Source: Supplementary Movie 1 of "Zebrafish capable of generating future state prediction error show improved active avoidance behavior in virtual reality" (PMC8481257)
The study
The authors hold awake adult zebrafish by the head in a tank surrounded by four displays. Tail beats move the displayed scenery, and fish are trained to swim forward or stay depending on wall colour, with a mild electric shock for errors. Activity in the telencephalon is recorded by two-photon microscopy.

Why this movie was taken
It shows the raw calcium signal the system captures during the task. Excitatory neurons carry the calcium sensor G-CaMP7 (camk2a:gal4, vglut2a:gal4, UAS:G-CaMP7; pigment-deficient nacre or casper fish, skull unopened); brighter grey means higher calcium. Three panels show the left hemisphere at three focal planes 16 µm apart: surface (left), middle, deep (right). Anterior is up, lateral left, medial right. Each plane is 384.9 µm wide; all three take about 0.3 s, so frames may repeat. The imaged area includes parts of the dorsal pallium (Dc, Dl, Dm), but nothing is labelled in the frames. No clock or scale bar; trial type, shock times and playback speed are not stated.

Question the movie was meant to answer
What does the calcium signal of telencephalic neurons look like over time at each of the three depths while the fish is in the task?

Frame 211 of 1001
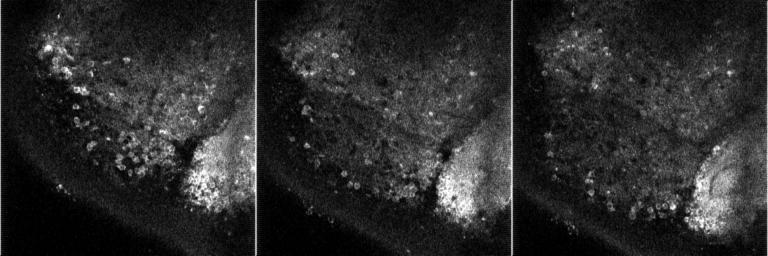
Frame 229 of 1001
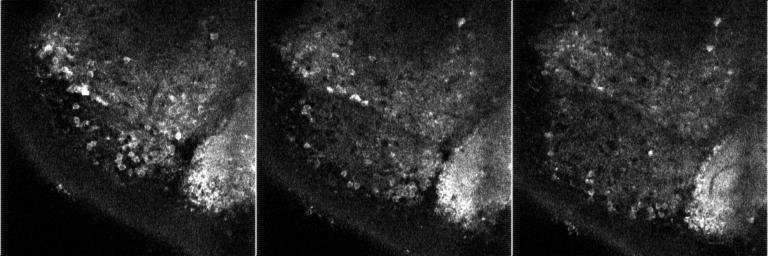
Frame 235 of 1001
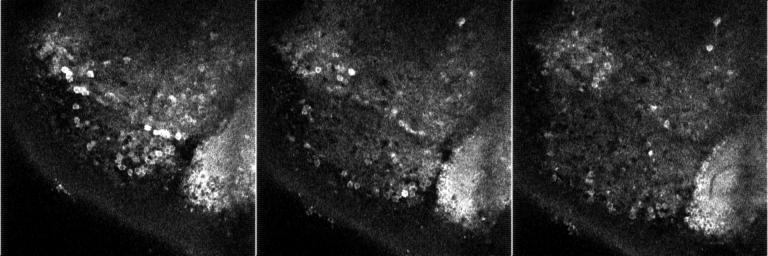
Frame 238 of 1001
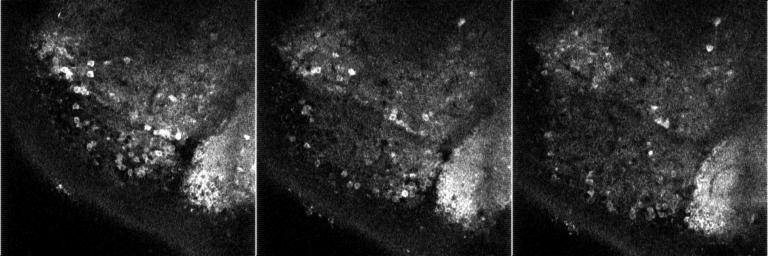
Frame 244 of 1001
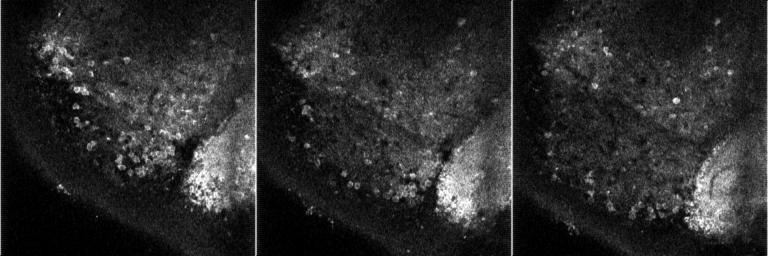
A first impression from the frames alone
The first probable trial recruits a large staggered boundary ensemble that later trials of the same type do not reproduce. Seen: after about 226 frames without a stray-light change, the first drop is followed by a lateral row at two depths, then a row beside the cleft, then a medial chain. Later burst-set episodes at the same light level involve a smaller set without the lateral rows. A fixed colour response predicts similar recruitment each time. Inference: the first trial carries surprise, novelty, arousal or a prediction mismatch that then adapts. It is a single event and boundary sweeps also occur between trials, so coincidence with a spontaneous sweep is possible.

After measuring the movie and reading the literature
First wall-colour change sets off largest forebrain burst
In one recording of one fish, 63 of 1015 measured spots in the forebrain lit up at the first change of scenery, about twice the next largest event, while later trials at the same light level lit 15 or fewer; part of the same chain of cells fired again minutes later, starting before a trial began.

What is missing comes first: there is one event in one fish, no tail trace, and no other calcium movie (0 of 2). The cause cannot be settled here.

What is seen is a large burst at the first trial. Light leaking from the displays lets trials be read from the dark corners of the image. It is flat for 225 frames, falls at frame 227, then alternates regularly. Set against the published 25 s cycle, the quiet period lasts about 130 s. Two depths of fall probably mark the two wall colours.

In the first sampled frames of that fall, cells light up along the border between the anterior and posterior fields: a lateral row in the surface and middle planes, then cells by the cleft and a medial chain. Of 1015 spots chosen without regard to activity, 63 become active, about 31 after merging neighbours. Same-length windows before the trial never exceed 8. All 7 complete later trials at the same light level give 15 or fewer. The next largest event gives 31, so the burst is about twice, not many times, its nearest rival. Image motion stays below a pixel.

The claim that the rows do not come back needs correcting. Near frame 723, in the white interval about 8 s before trial 13, the lateral row fires again. Nine of 31 merged cells take part, more slowly and in similar order (rho 0.78, p=0.009, window picked by eye). The other five windows tested show no order match, so order repeats in 1 of 6. A sweep from lateral to medial fails over all cells and holds in the middle plane only. Trials 13 and 14, at the other light level, recruit 20 and 13, so there is no smooth decline.

Most likely the first change of scene set off the burst, directly or through arousal or movement (about 55%). A meeting with a spontaneous sequence (about 22%) or a struggle alone (about 17%) remain open; the largest image shift falls inside the burst. Surprise, novelty and mismatch are untested labels. A fixed colour response explains only the small repeating group.

The parts of the paper I read do not describe this burst, and Figs 7-9 were not opened. In most adaptation plots the first trial does not stand out; Supplementary Fig. 6 may be an exception. Waning of visual responses with repetition is known in larvae (abstracts only). The source is the only paper opened. The deciding test is the raw first trials of other sessions and fish, with tail traces.

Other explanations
1. Chance meeting of the first onset with a spontaneous sequence, about 22%. For: the lateral chain recurs in similar order, starting before a trial. Against: 0 such events in about 130 s of baseline, and the later event lacks the medial part. Starting within about 4 frames of this onset has roughly a 0.5% chance if starts are uniform in time; that figure is post hoc.

2. Movement or struggle as the sole cause, about 17%. For: largest transient shift (0.23 px, frame 231) inside the burst, already 0.07 px at 227. Against: other transients of 0.10-0.15 px (309, 353, 395, 489, 495, 785, 827) accompany 2-11 active spots; but none is as large, so a stronger movement is not excluded. The burst itself may bias the shift estimate. Needed and missing: the tail trace.

3. Electric shock, under 5%. A shock follows a failed trial; the burst starts at onset and is fading at the end. The 10 deep and 9 shallow falls fit the shock-free adaptation session of ten plus ten, but also the first 20 trials of a training session.

4. Optical artefact, under 2%. Displacement is sub-pixel, single cells light one after another, and falling stray light cannot brighten cells (inference).

5. Fixed colour response. Rejected as the whole account: same-level trials recruit 3-15 spots, not 63. Adequate for the small repeating group.

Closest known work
Only one paper was opened: PMC8481257 (source, opened). Same movie and method; ensembles that follow colour, rule and scenery-flow error over repeated trials. Left as new against it: a one-off burst at the first trial of one recording, and a partial later repeat in similar order.
The rest were seen as search abstracts only, so they are leads:
PMC10727501: larval zebrafish, repeated dark flashes, most response classes shrink and some do not. Same: strong early response, less on repetition. Differs: larva, habituation rather than a single drop.
PMC8850451: brain-wide habituation to looms in larvae. Same kind, different age and stimulus.
PMC4548223: larval dorsal telencephalon responds to red light flashes; repeated stimulation. Differs in age and scale.
PMC6709220: teleost DL, sparse coding of object encounters. Possible cellular basis; not a test.
PMC11573742: later adult zebrafish VR study, on learning.
Six searches showed no abstract on an ordered chain of neurons at this boundary; that is weak evidence of absence.

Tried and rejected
Activity-selected spots gave 91 at trial 1 but favour the biggest event; spots from the mean image gave 63. The order match of rho 0.87, p=5e-8 over 23 spots counted the same cells more than once; merging left 9 cells, rho 0.78, p=0.009. The window was chosen after seeing the event, so p is optimistic; in a sliding scan it was the only event with at least 8 shared cells. Of the five later windows with at least 5 shared cells, order matched in this one event only: 305-331 (0.10), 393-411 (0.10), 479-499 (-0.60), 767-801 (-0.66), 823-845 (-0.03) did not match, and those contain the repeating group. That is 1 of 6 events in favour. A lateral-to-medial wave over all planes failed. Distance from the earliest cells rises with time within the 9 shared cells (rho 0.86 and 0.75), but they were chosen for joining both events. I sought the trial order in plotted sessions to recover tail movement and found none.

